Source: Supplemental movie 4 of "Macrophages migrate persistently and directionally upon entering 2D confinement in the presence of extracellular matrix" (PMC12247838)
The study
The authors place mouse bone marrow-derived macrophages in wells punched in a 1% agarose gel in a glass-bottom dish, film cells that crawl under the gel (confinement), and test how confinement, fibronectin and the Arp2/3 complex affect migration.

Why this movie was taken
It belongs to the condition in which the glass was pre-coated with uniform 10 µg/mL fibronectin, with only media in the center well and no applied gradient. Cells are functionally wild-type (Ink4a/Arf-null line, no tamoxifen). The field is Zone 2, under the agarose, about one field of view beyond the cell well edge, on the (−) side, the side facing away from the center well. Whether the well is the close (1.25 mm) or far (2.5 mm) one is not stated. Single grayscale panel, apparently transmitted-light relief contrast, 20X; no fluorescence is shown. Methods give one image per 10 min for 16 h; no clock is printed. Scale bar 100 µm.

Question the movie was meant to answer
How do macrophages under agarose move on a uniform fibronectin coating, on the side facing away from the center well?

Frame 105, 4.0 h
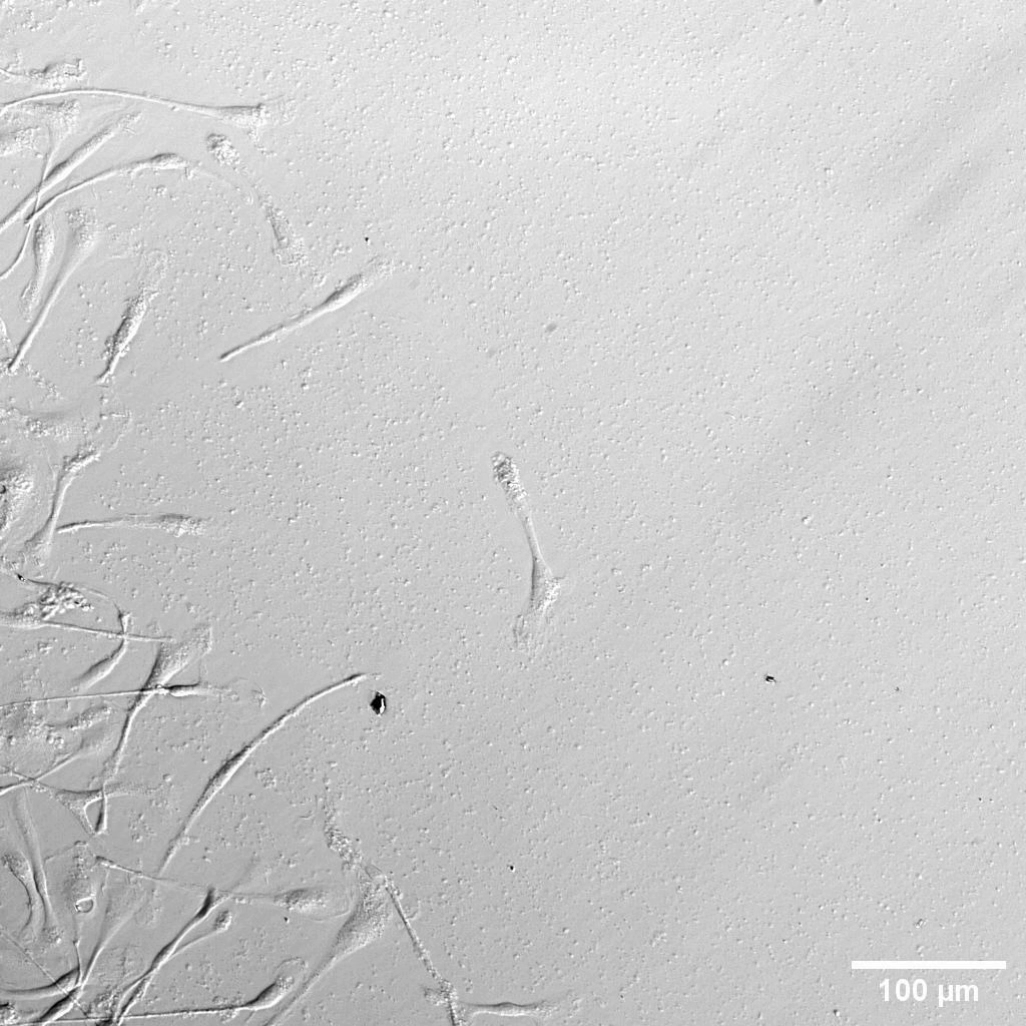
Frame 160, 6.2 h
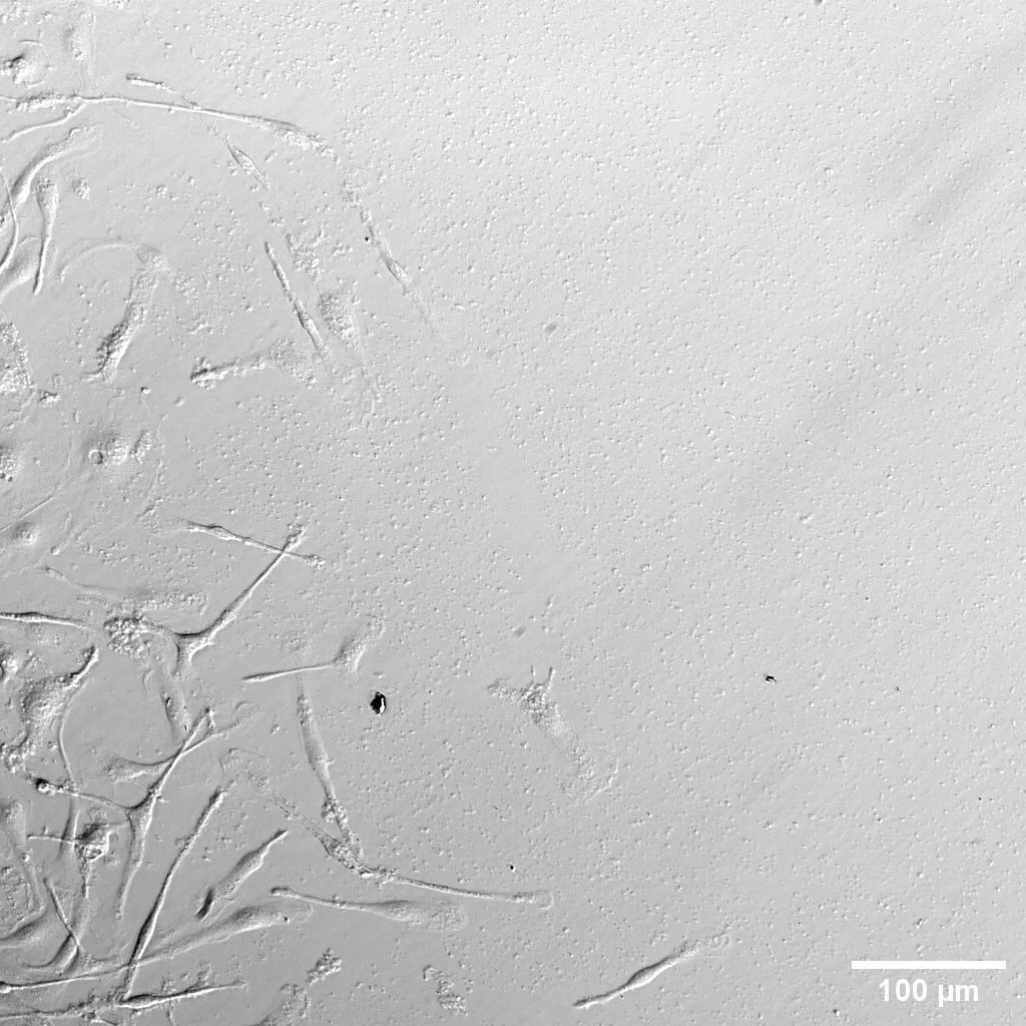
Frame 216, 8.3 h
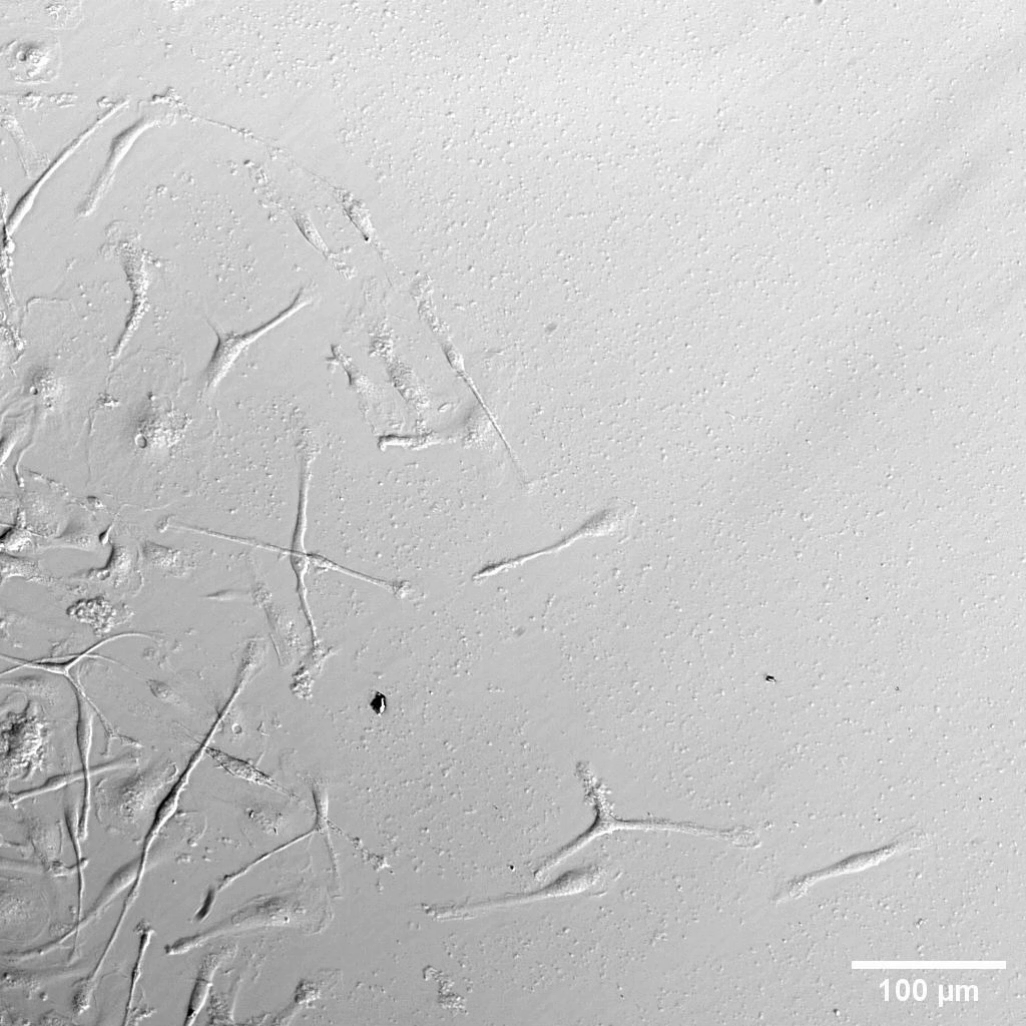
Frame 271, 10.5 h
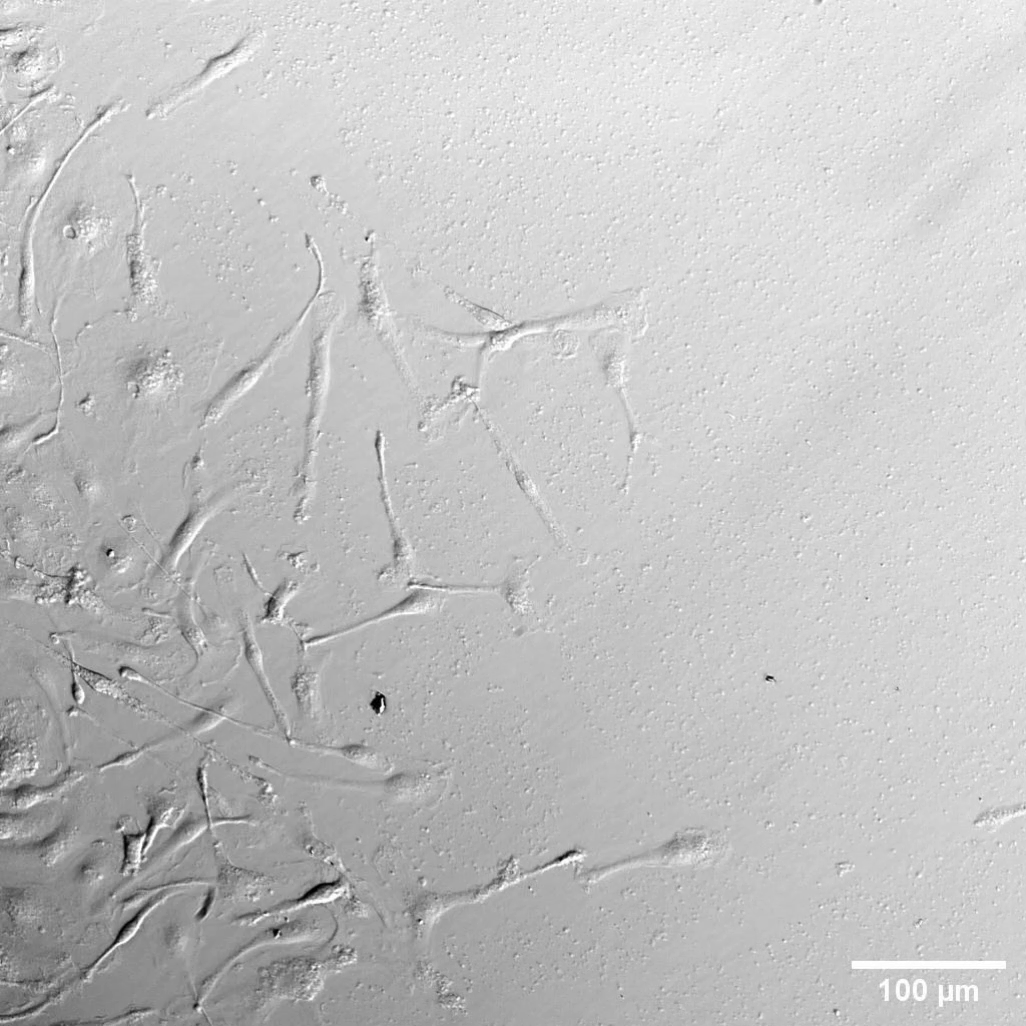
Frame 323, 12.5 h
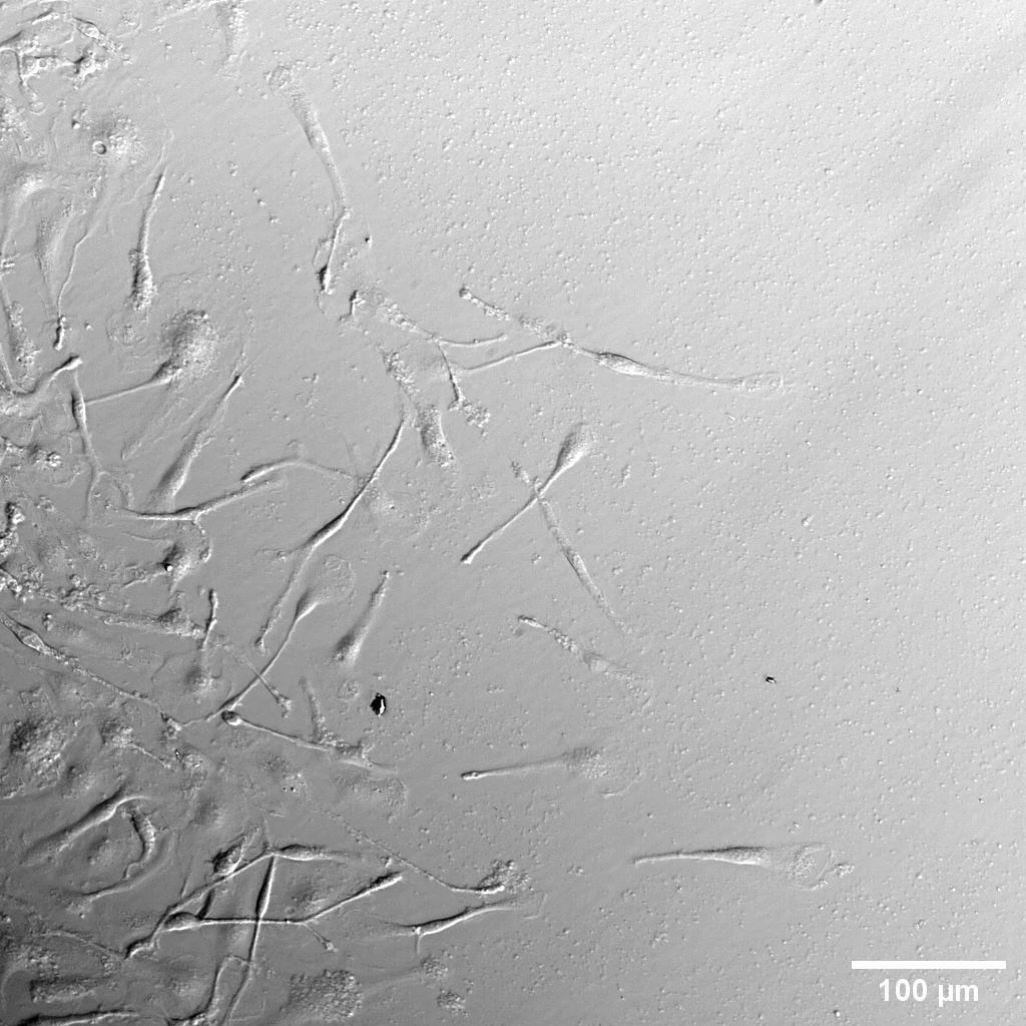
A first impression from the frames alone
Invaded ground loses its fine bumps while unvisited ground keeps them. In the close-ups, bumps are dense everywhere at 0 h. By about 8-10 h the ground among the cells looks smooth, while bumps persist on the open side. The spatial match with cell visits makes a whole-field focus change unlikely. Cells could sweep up, ingest, press down or digest the material, or lift the gel locally. What the bumps are is unknown. If clearing is durable, followers crawl on a different surface from pioneers although the coating began uniform.

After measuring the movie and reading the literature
Crawling macrophages leave smooth tracks in bumpy ground
In one film of macrophages crawling under a gel, the fine bumps on the ground were lost along five of seven examined paths and stayed lost for hours, while untouched ground a few micrometres away kept its bumps; what the bumps are and where they go was not shown.

In this one field, ground crossed by macrophages loses its fine bumps. Three things could not be tested: what the bumps are, whether they are carried away, and whether followers behave differently afterwards. The movie has no label, no gel beads and no height information.

The clearest case is a lone cell that leaves a smooth track about as wide as itself, with bumps on both sides, by 3-4.5 h. Following 3,471 bumps, 84% of 1,423 never-visited ones were recognisable at the end against 16% of 728 visited bare sites. Visited sites were worse than unvisited sites in 26 of 29 blocks that held both. Of seven path regions, five cleared when scored well inside the cell outline; one did not (6 or so of 9 sites kept), and one had a single site. In the non-clearing region the cell had hardly moved off and static marks contaminate the outline, so I call it undecided.

Contact time matters: 52% of sites survived one image under a cell, 17% four to seven, and 2% sixteen or more. The border is a few micrometres wide, neighbouring untouched bumps barely change, and sites bare for a median of 8.6 h do not recover. A field-wide focus change would not do this; in media-2, where one happens, the same measure reports it.

Where the material goes is inferred. The lone cell trails a grainy lump, and one granular clump stays put from about frame 323. But the lump's texture energy fell at 4 of 10 steps and its area shrank before it grew, and cells have granules of their own. Pressing flat, digestion at contact and lasting gel deformation remain open.

The bumps need not be fibronectin: similar sparse ones lie over uncoated glass, and another coated field lacks them. Yet fibronectin deposited in the gradient condition is punctate, so it remains possible. No other opened movie repeats the result; media-2 gave a null first test and a small, weak hint second.

The paper does not report it in the figures and passages I read, though it speculates that first responders may remove cues or alter matrix. Phagokinetic tracks and particle clearing by front cells are known. What is left as new is the setting, and a caution that the surface in this assay may change under the cells. Labelled fibronectin imaged along cell paths, with beads in the gel, would decide.

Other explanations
1) Field-wide focus, lighting or compression change: 0.03. Against: neighbours keep 0.83 and the border is sharp. The measure does report such a change in media-2. 2) Lasting lift or deformation of the gel, moving relief out of focus: about 0.1. Against: border of a few micrometres and no recovery; no height data, so not excluded. 3) Flattening or smoothing in place: about 0.2. Fits the edge, durability and the rise with contact time; does not predict the tail lump or stationary clump. 4) Digestion at contact: about 0.07; fits the rise with time. Digestion at a distance is disfavoured by the border. 5) Sweeping against uptake: not separable; the authors report dextran inside cells, showing uptake is possible.

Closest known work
Nearest, opened at passages: PMC2195451, motile cells clear latex beads from fibronectin-coated plates, leaving phagokinetic tracks; it cites Albrecht-Buehler 1977. Same: tracks cleared by contact. Differs: beads added on purpose; agarose confinement and macrophages did not appear in the passages read. PMC5691206, opened at passages: front cells of a spreading aggregate take up particles and clear the substrate, and the next row takes the remainder; particles may also stick to the membrane. Differs: cohesive sheet, added particles. PMC5299216 and PMC10198726: abstracts only, on rearward bead movement and on leader cells remodelling fibronectin. Left as new: only the setting, native relief at the glass-gel interface lost under confined macrophages, with loss rising with contact time. Four searches are a limited search.

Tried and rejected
Field-wide image change: rejected for this movie by local controls. Equating bumps with fibronectin: unsupported. A tail lump that grows steadily: not supported, area fell from 1,642 to about 507 um2 before rising. Every path clears: not supported, B 67-79% present, C too few. Paths C and E had no usable neighbours; E was scored with the strict outline in a check. Three blocks of 29 went against. media-2: first test showed no difference (later frames 0.62-0.63 visited against 0.57 unvisited, slightly the wrong way); a second reference gave a small difference the right way; treated as undecided. Limits: mask checked by eye, misses thin lamellae and includes static marks; one movie, one field.

